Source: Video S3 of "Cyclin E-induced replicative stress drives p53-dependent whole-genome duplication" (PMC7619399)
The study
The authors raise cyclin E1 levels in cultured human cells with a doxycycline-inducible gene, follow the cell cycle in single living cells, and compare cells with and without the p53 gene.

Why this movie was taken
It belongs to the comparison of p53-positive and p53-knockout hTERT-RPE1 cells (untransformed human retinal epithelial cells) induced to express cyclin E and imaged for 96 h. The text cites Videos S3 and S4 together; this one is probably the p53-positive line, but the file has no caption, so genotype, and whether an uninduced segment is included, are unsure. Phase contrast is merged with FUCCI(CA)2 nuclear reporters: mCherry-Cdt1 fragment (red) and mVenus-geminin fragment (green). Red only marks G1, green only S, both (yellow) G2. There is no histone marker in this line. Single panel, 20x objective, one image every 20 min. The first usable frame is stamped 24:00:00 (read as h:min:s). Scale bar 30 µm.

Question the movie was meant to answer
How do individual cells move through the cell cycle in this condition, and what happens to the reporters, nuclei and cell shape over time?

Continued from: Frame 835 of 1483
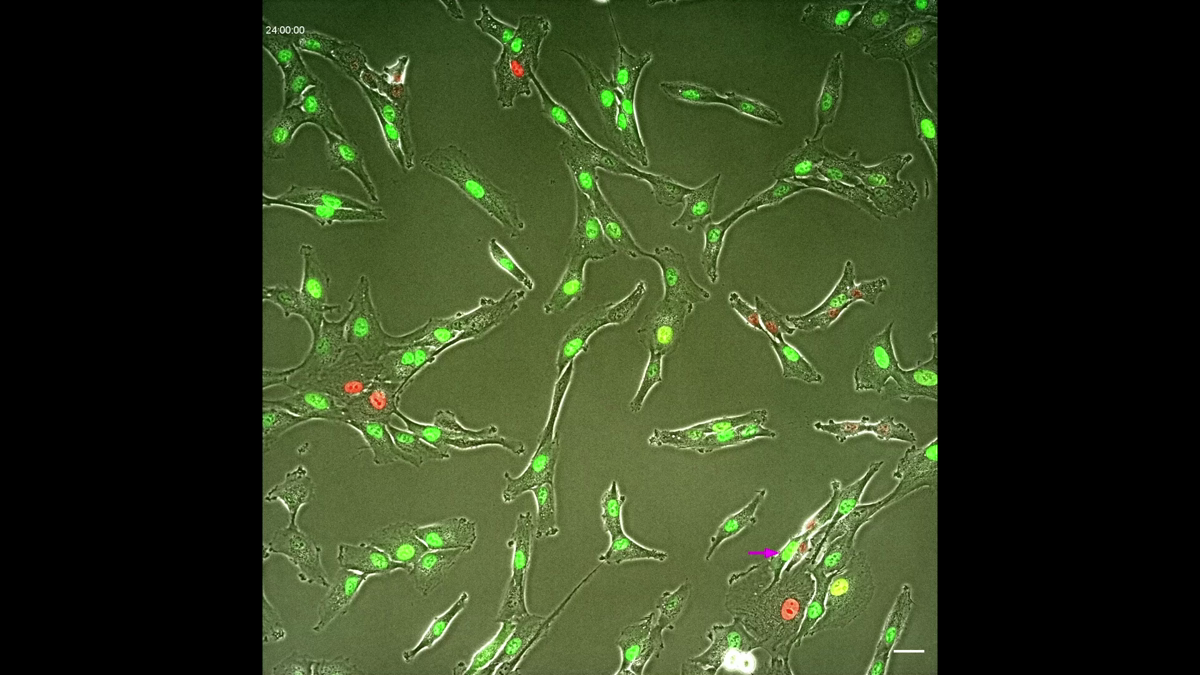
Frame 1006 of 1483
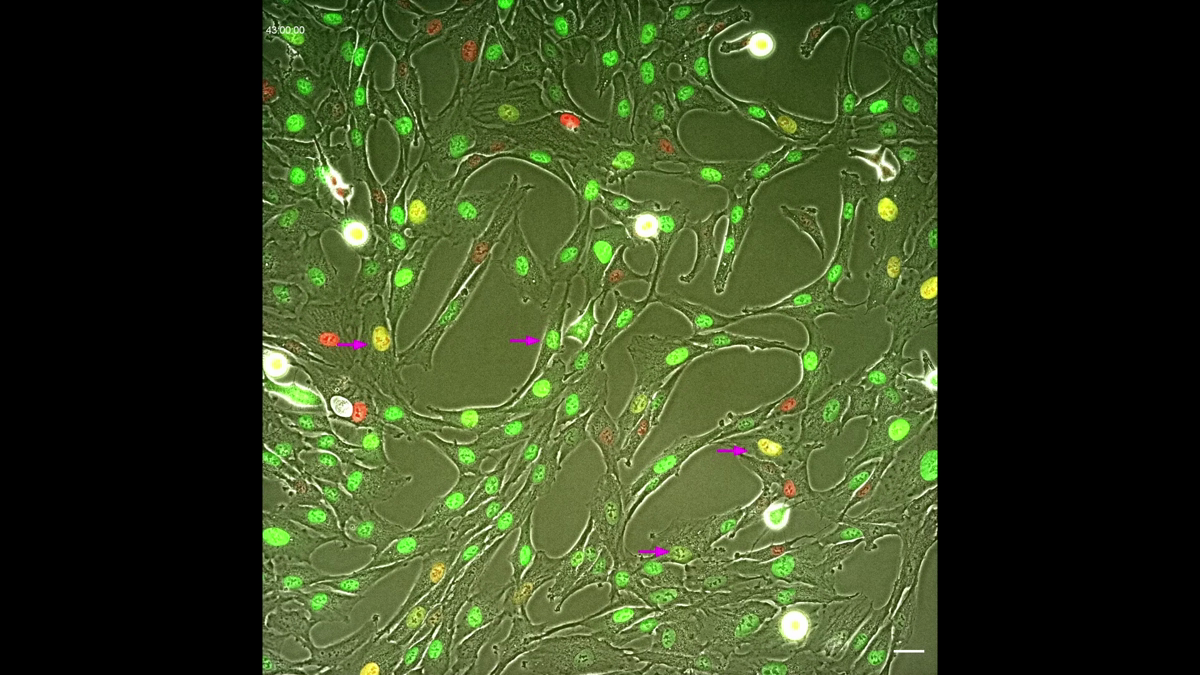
Excess cyclin E pushes many cells into a G2-like state from which several do not divide. Nuclei carrying both reporters rise from about 4% to about 25% by 31 h, then fall to about 12%; the uninduced cells never exceeded about 4%. Four arrowed cells show what can follow, none rounding. All start geminin-rich or mixed and lose much geminin as Cdt1 accumulates. Two then lose Cdt1 and rebuild speckled geminin, the order of S entry, which would double the genome. One stays Cdt1-only. One regains geminin but keeps Cdt1, so replication is doubtful there. Replication stress probably engages p53-p21 and APC/C-Cdh1 in G2; geminin loss lets origins be relicensed, and excess cyclin E-CDK2 fires them. DNA content is not measured.

The large Cdt1 nucleus at lower right was not arrested: Cdt1 gives way to geminin within about 3 h, and some 7 h later the cell rounds and leaves two small Cdt1 nuclei. Its mixed neighbour stays in apparent G2 for over 11 h, then remains rounded for about 7 h, a stalled mitosis. Several others also stay rounded for hours. Two intense Cdt1 nuclei at left persist, consistent with durable arrest.

Many cells still divide, and the sheet grows.

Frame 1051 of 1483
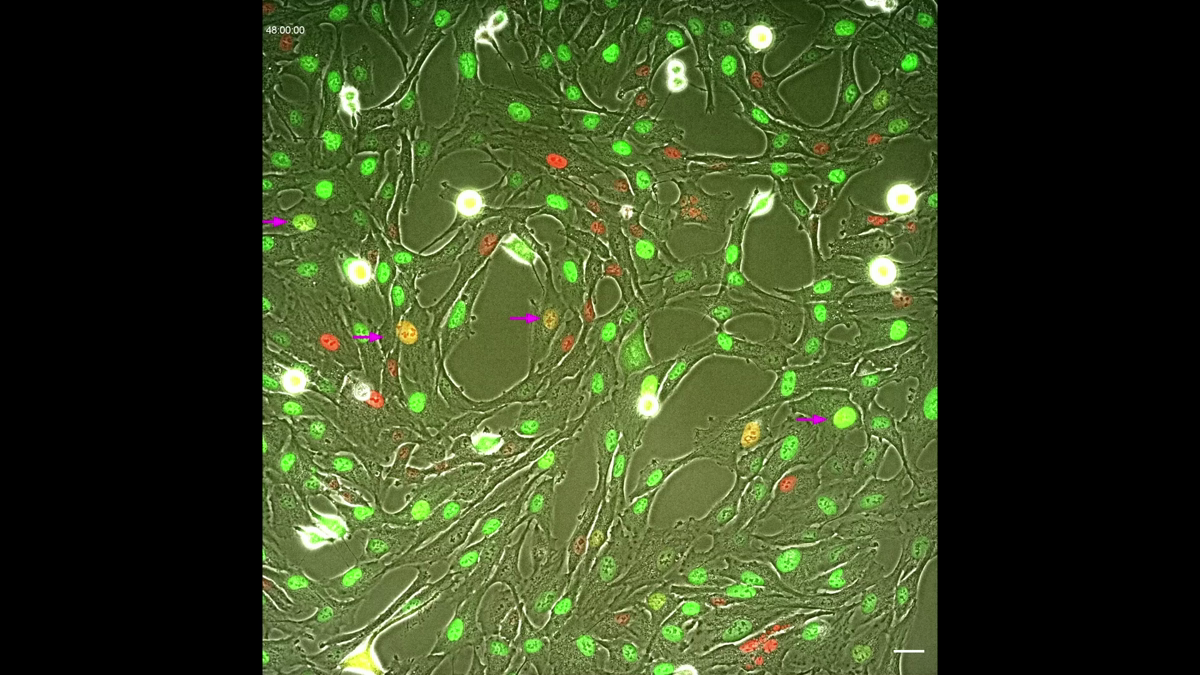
Excess cyclin E now appears to give cells two ways of failing to divide. Some begin to leave G2: the tracked central nucleus gains Cdt1 as geminin falls by more than half, without rounding or making daughters, and the tracked mixed nuclei at left and lower right also lose part of their geminin and stay single. This fits p53-p21 activating APC/C-Cdh1, though none has cleared geminin yet.

Others enter mitosis but fail to complete it. The lower-right stalled cell stays rounded for over 3 h more, about 10 h in all, then flattens with one cluster of Cdt1-positive nuclear fragments. This fits mitotic slippage: cyclin B falls without anaphase, and nuclear envelopes re-form around scattered chromosomes. A similar cluster follows a cell above centre after about 9 h of rounding. In breast cancer cells, excess cyclin E1 likewise lengthens mitosis and raises slippage (PMC7463708). Three cells stay rounded for all 5 h, stalled or dying, and the large mixed upper-left nucleus rounds for at least 1.7 h.

By contrast, two geminin-rich cells near the centre round and give way to small Cdt1 nuclei within about an hour, so normal division persists. Under-replicated or damaged DNA, or cyclin E itself restraining APC/C-Cdh1, could cause the failed mitoses.

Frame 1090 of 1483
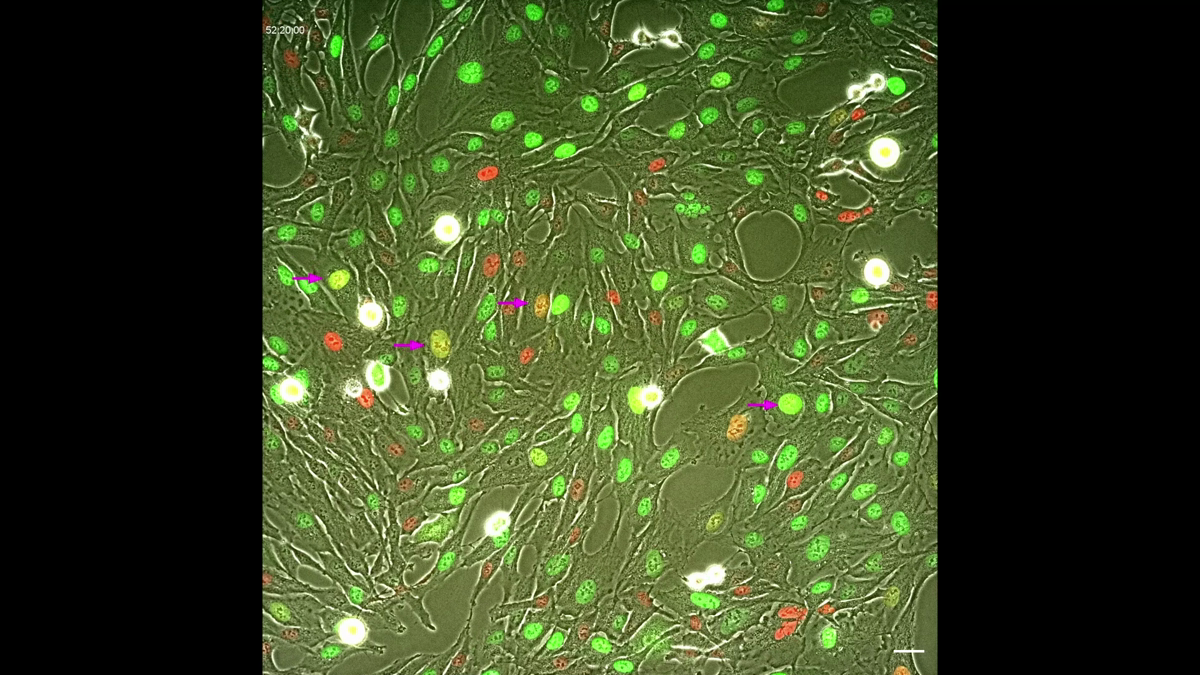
A cell with a fragmented nucleus now re-enters S phase, so failing mitosis need not end cycling. The cluster of Cdt1-positive fragments right of centre loses Cdt1 within about 40 minutes, then gains geminin evenly across its lobes. That order fits origin firing, with CRL4-Cdt2 destroying Cdt1 while APC/C-Cdh1 stays off. Because this cell apparently slipped from mitosis undivided, replication would take its genome beyond the normal doubling, probably driven by cyclin E-CDK2. The lower-right fragmented cell keeps Cdt1, so p53-p21 may be holding it, or it may just be slower.

Another rounded cell near the top edge flattens into an irregular Cdt1-positive nucleus, probably another slippage. The tracked orange nucleus at left regains geminin as Cdt1 fades, again without rounding, while the central one stays mixed. The right-hand tracked nucleus slowly gains Cdt1, as in G2.

Several cells stay rounded for all 4.3 h, stalled or dying, yet neighbours round and produce small Cdt1 daughters in about an hour, and the sheet closes further.

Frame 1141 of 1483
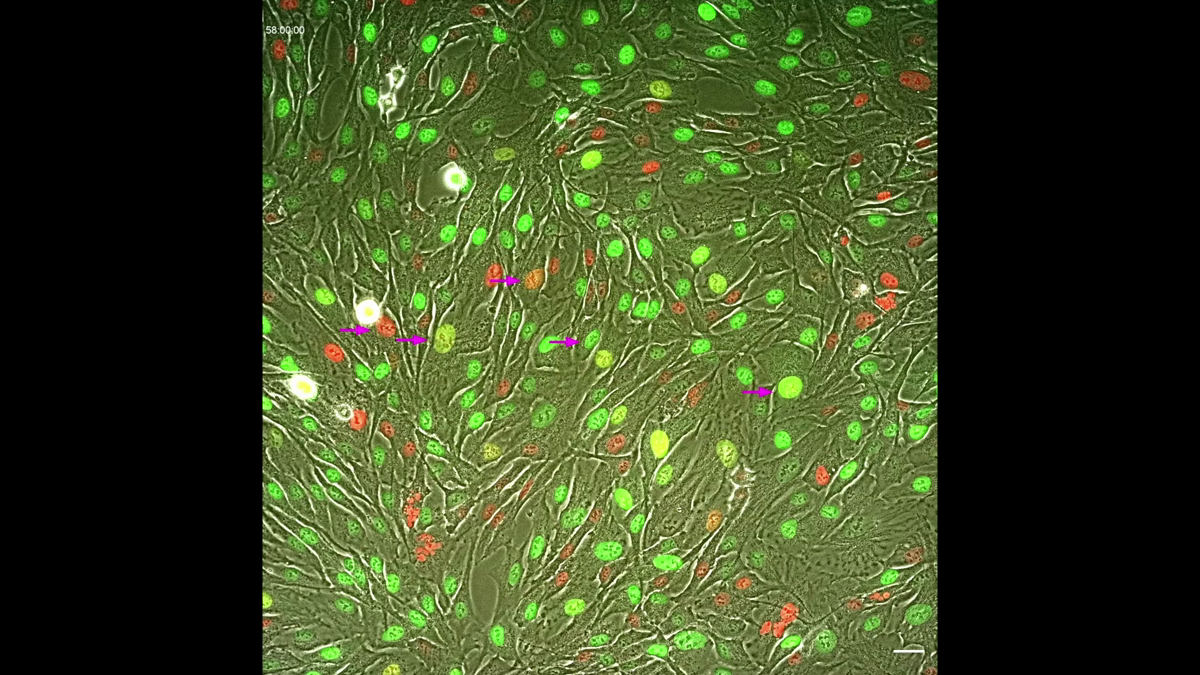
Prolonged mitoses now end in a common outcome: undivided or badly divided cells with shattered nuclei. At least four long-rounded cells, two at upper right, one at lower left and one above the left-hand tracked cells, flatten within about 3.7 h into clusters of Cdt1-positive fragments. Slippage fits, with APC/C clearing geminin and membranes re-forming around scattered chromosomes. The lower-left cluster becomes two, so faulty segregation is also possible. The cluster above the tracked cells fades within about 2 h, perhaps through S entry or micronuclear rupture. The older lower-right cluster keeps Cdt1, favouring arrest. Two cells at left remain rounded throughout.

The leftmost tracked mixed nucleus loses geminin and remains single, supporting G2 exit, though a rounded neighbour partly hides the transition. An intense upper Cdt1 nucleus instead gains geminin as Cdt1 falls, fitting S entry, so strong Cdt1 alone does not mean permanent arrest. The other tracked mixed cells remain unresolved.

Normal division persists: the central geminin-rich neighbour forms a doublet, and the sheet nearly closes.

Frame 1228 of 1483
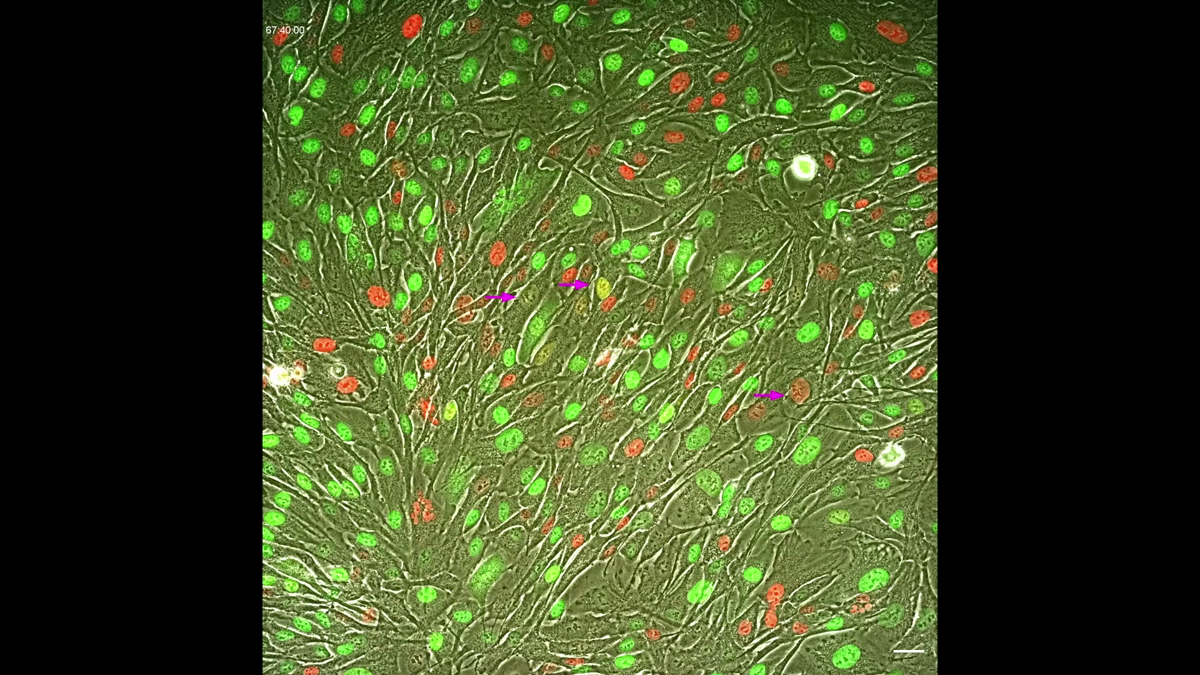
G2 exit without division now completes in two tracked cells. The left and right mixed nuclei each keep strong geminin for hours, then lose it within about 3 h; both remain large, single and Cdt1-positive, without visible rounding. Such rapid geminin loss fits APC/C-Cdh1 switching on in G2, probably through p53-p21. The central tracked nucleus goes further: its Cdt1 fades almost completely and weak, speckled geminin is left, suggesting early S phase without division. The fourth gains Cdt1 and stays mixed, as in G2.

Slipped cells also diverge. Geminin returns across many small lobes in the cluster above the tracked cells, supporting S re-entry over rupture as the reason its Cdt1 faded. The lower-left and lower-right clusters keep Cdt1 throughout, favouring arrest. One long-rounded left cell flattens into Cdt1-positive fragments. The other breaks up after about 28 h rounded, probably dying; uninduced cells rounded for less than about an hour.

Several flat cells finally show geminin outside the nucleus, perhaps from mitotic entry or nuclear-envelope failure. Other cells round and form doublets, and the last gaps close.

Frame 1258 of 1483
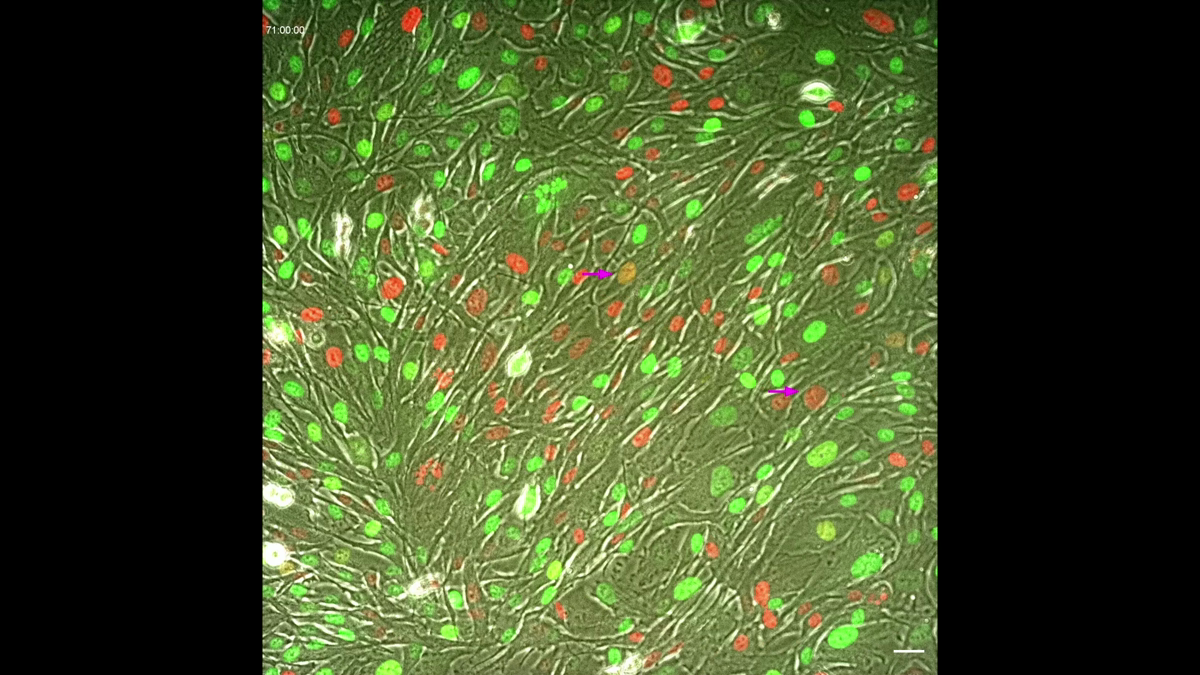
Normal mitosis clearly persists in the induced cells. Near the centre, two flat cells whose geminin had spread beyond the nucleus lose it within about 40 minutes, contract and give small Cdt1 nuclei. The upper-right rounded cell does likewise, and a large geminin-rich cell rounds, then loses its signal. APC/C-driven destruction at anaphase explains this speed, so the spread geminin marked mitotic entry in those two cells rather than envelope failure.

Over the same 3.3 h, the fourth tracked nucleus shifts from mixed to mostly Cdt1 without rounding. This gradual geminin loss suggests another G2 exit, though it is incomplete. The right-hand tracked nucleus stays large and Cdt1-positive, favouring arrest.

Among the slipped cells, the upper cluster brightens strongly across its lobes, supporting continued S phase, probably driven by cyclin E-CDK2. A nearby large, lobed nucleus also gains geminin, whereas the lower clusters keep Cdt1. One rounded cell at lower left persists for at least 1.7 h, possibly stalled or dying.

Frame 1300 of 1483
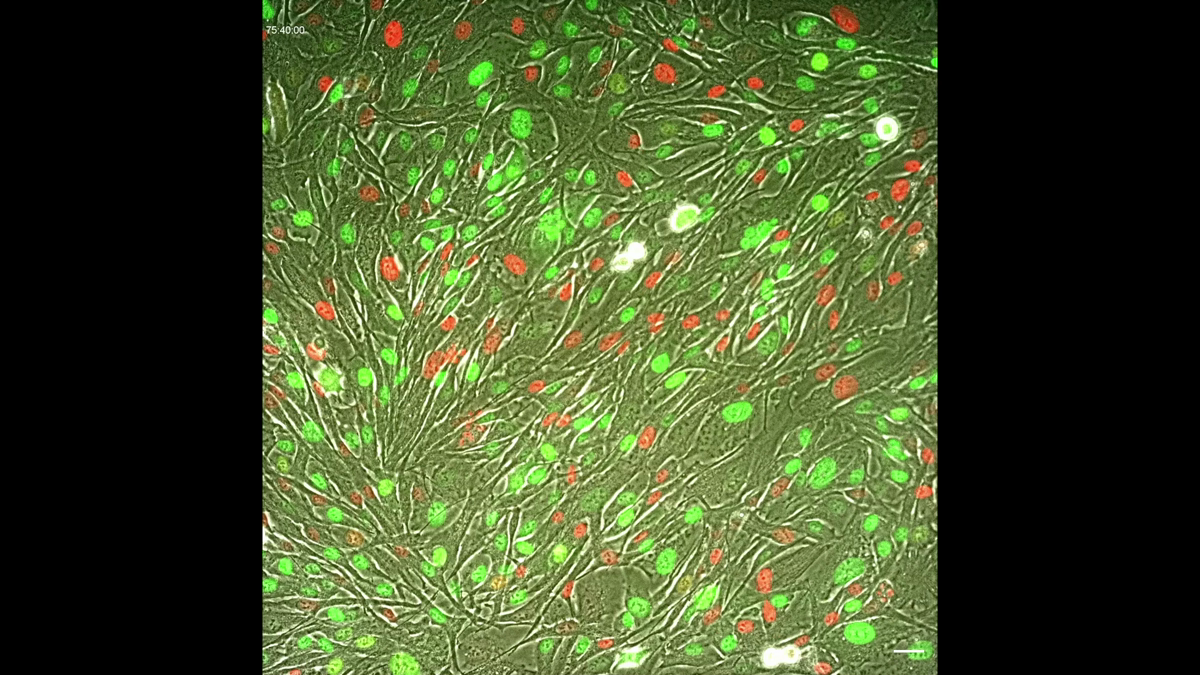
An undivided tracked cell now appears to go on from G2 exit. The upper tracked nucleus, which had shifted from mixed to mostly Cdt1, then loses nearly all signal within about 2 h without visible rounding. Low Cdt1 before geminin rebuilds would fit S-phase entry, but its later geminin cannot be followed clearly in this crowd. The right-hand tracked nucleus stays large, single and Cdt1-positive, further favouring arrest. A mixed nucleus at lower right completes another G2 exit: it gains Cdt1, then loses all its geminin within about 3 h as a single nucleus of unchanged size.

The slipped upper cluster keeps bright geminin in its lobes while geminin spreads into the surrounding cell over roughly 2 h. It has not rounded, so leaky micronuclear envelopes are as plausible as slow mitotic entry. A lobed nucleus to its right and a large nucleus right of centre brighten in geminin, consistent with advancing S/G2. The lower clusters keep Cdt1.

Normal mitosis continues: one rounded geminin-rich central cell becomes a geminin-poor doublet within 40 minutes.

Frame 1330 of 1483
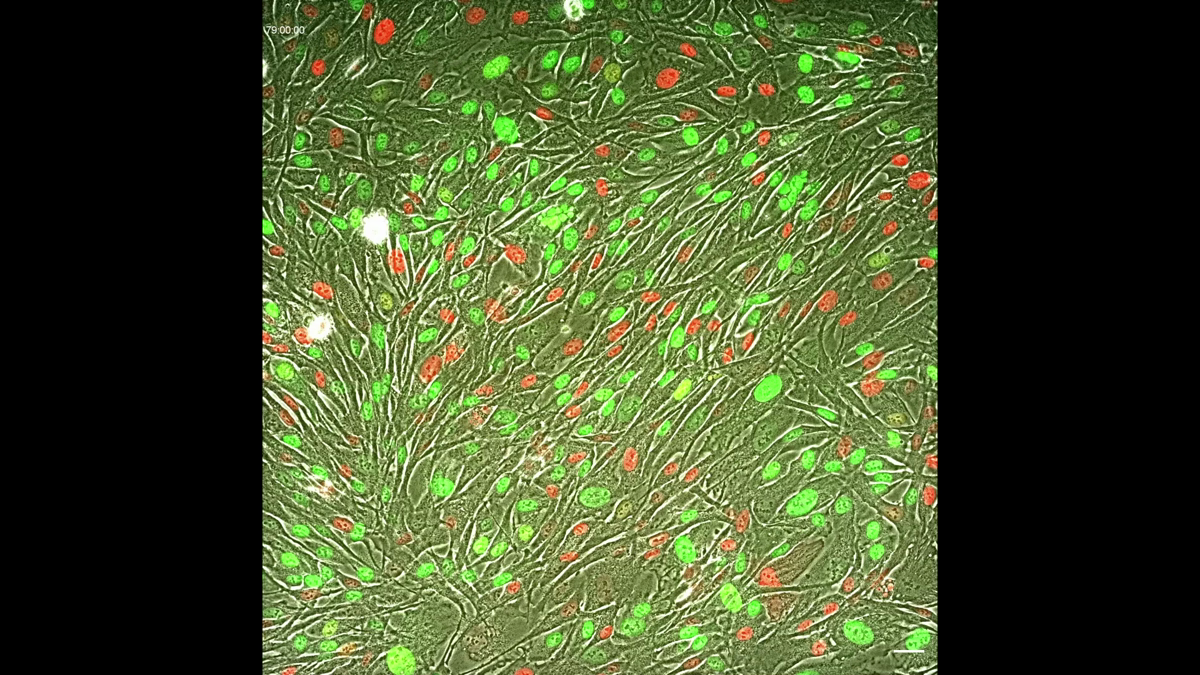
Stalled and normal mitoses continue side by side in the nearly closed sheet. One geminin-positive cell at left is already rounding at the start and stays rounded for about 3 h, then becomes ragged and loses visible geminin without forming daughters. This fits a prolonged mitosis, probably from damaged or under-replicated DNA, that is now ending in death or slippage. By contrast, a nearby flat cell spreads geminin beyond its nucleus, rounds, and becomes a geminin-poor doublet within about 80 minutes, and the upper-right rounded cell also divides.

The slipped upper cluster loses its cytoplasmic geminin within 40 minutes but keeps bright, distinct lobes to the end. Mitotic entry is therefore unlikely; a leak that resealed, or an overlapping neighbour, fits better. Its lobed counterpart to the right and several very large nuclei also stay geminin-rich, consistent with prolonged S/G2 and probably extra DNA.

Several large Cdt1 nuclei at left remain single, further favouring arrest.

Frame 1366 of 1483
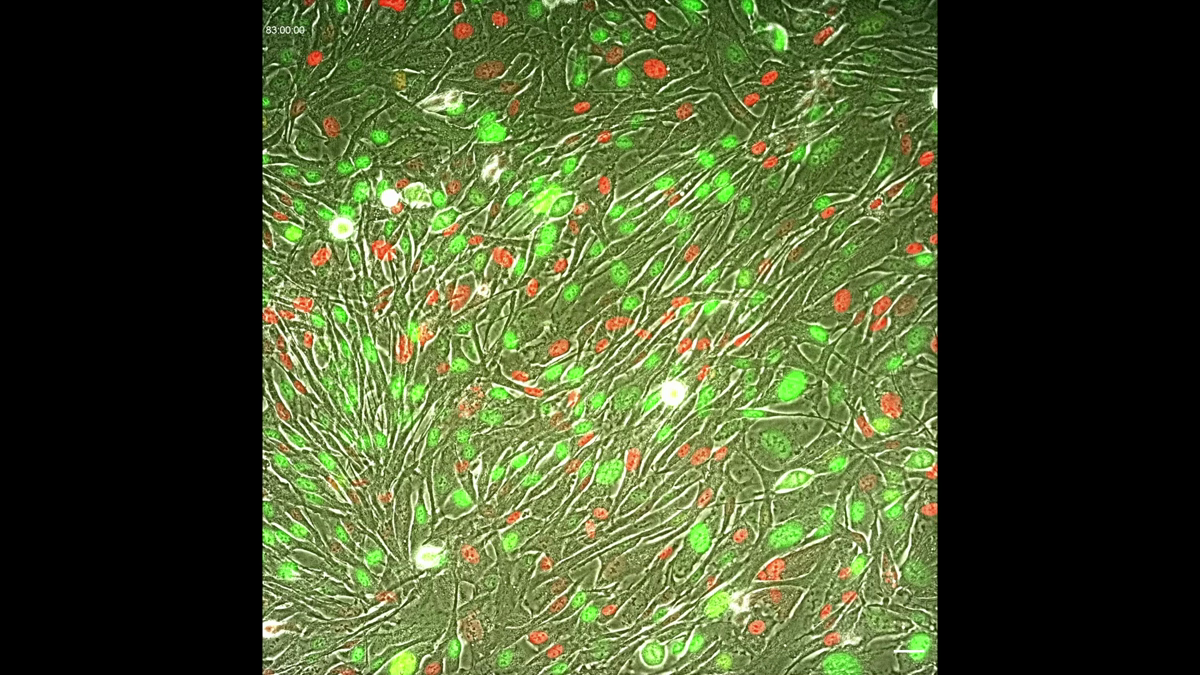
G2 exit without division recurs late in induction, and here the whole switch is visible. A very large, geminin-rich nucleus near the top left dims to a mixed state within about 80 minutes, then loses its remaining geminin over the next 40 minutes or so. It stays single, large and Cdt1-positive to the end, with no visible rounding. APC/C-Cdh1 activation in G2, probably through p53-p21, fits this better than a missed division.

Carrying both reporters does not commit a cell to that path. A small mixed central nucleus persists for nearly 3 h, then rounds into apparent mitosis, its outcome still open. Another weakly mixed lower-left cell rounds and yields a phase-bright doublet within 40 minutes.

The slipped upper cluster now looks like one cell advancing to G2: Cdt1 rises across its lobes while geminin stays high, and it does not round. One ragged, long-rounded left cell shrinks to a compact sphere without daughters, favouring death over slippage. The lower-left fragmented nucleus still keeps Cdt1, consistent with arrest.

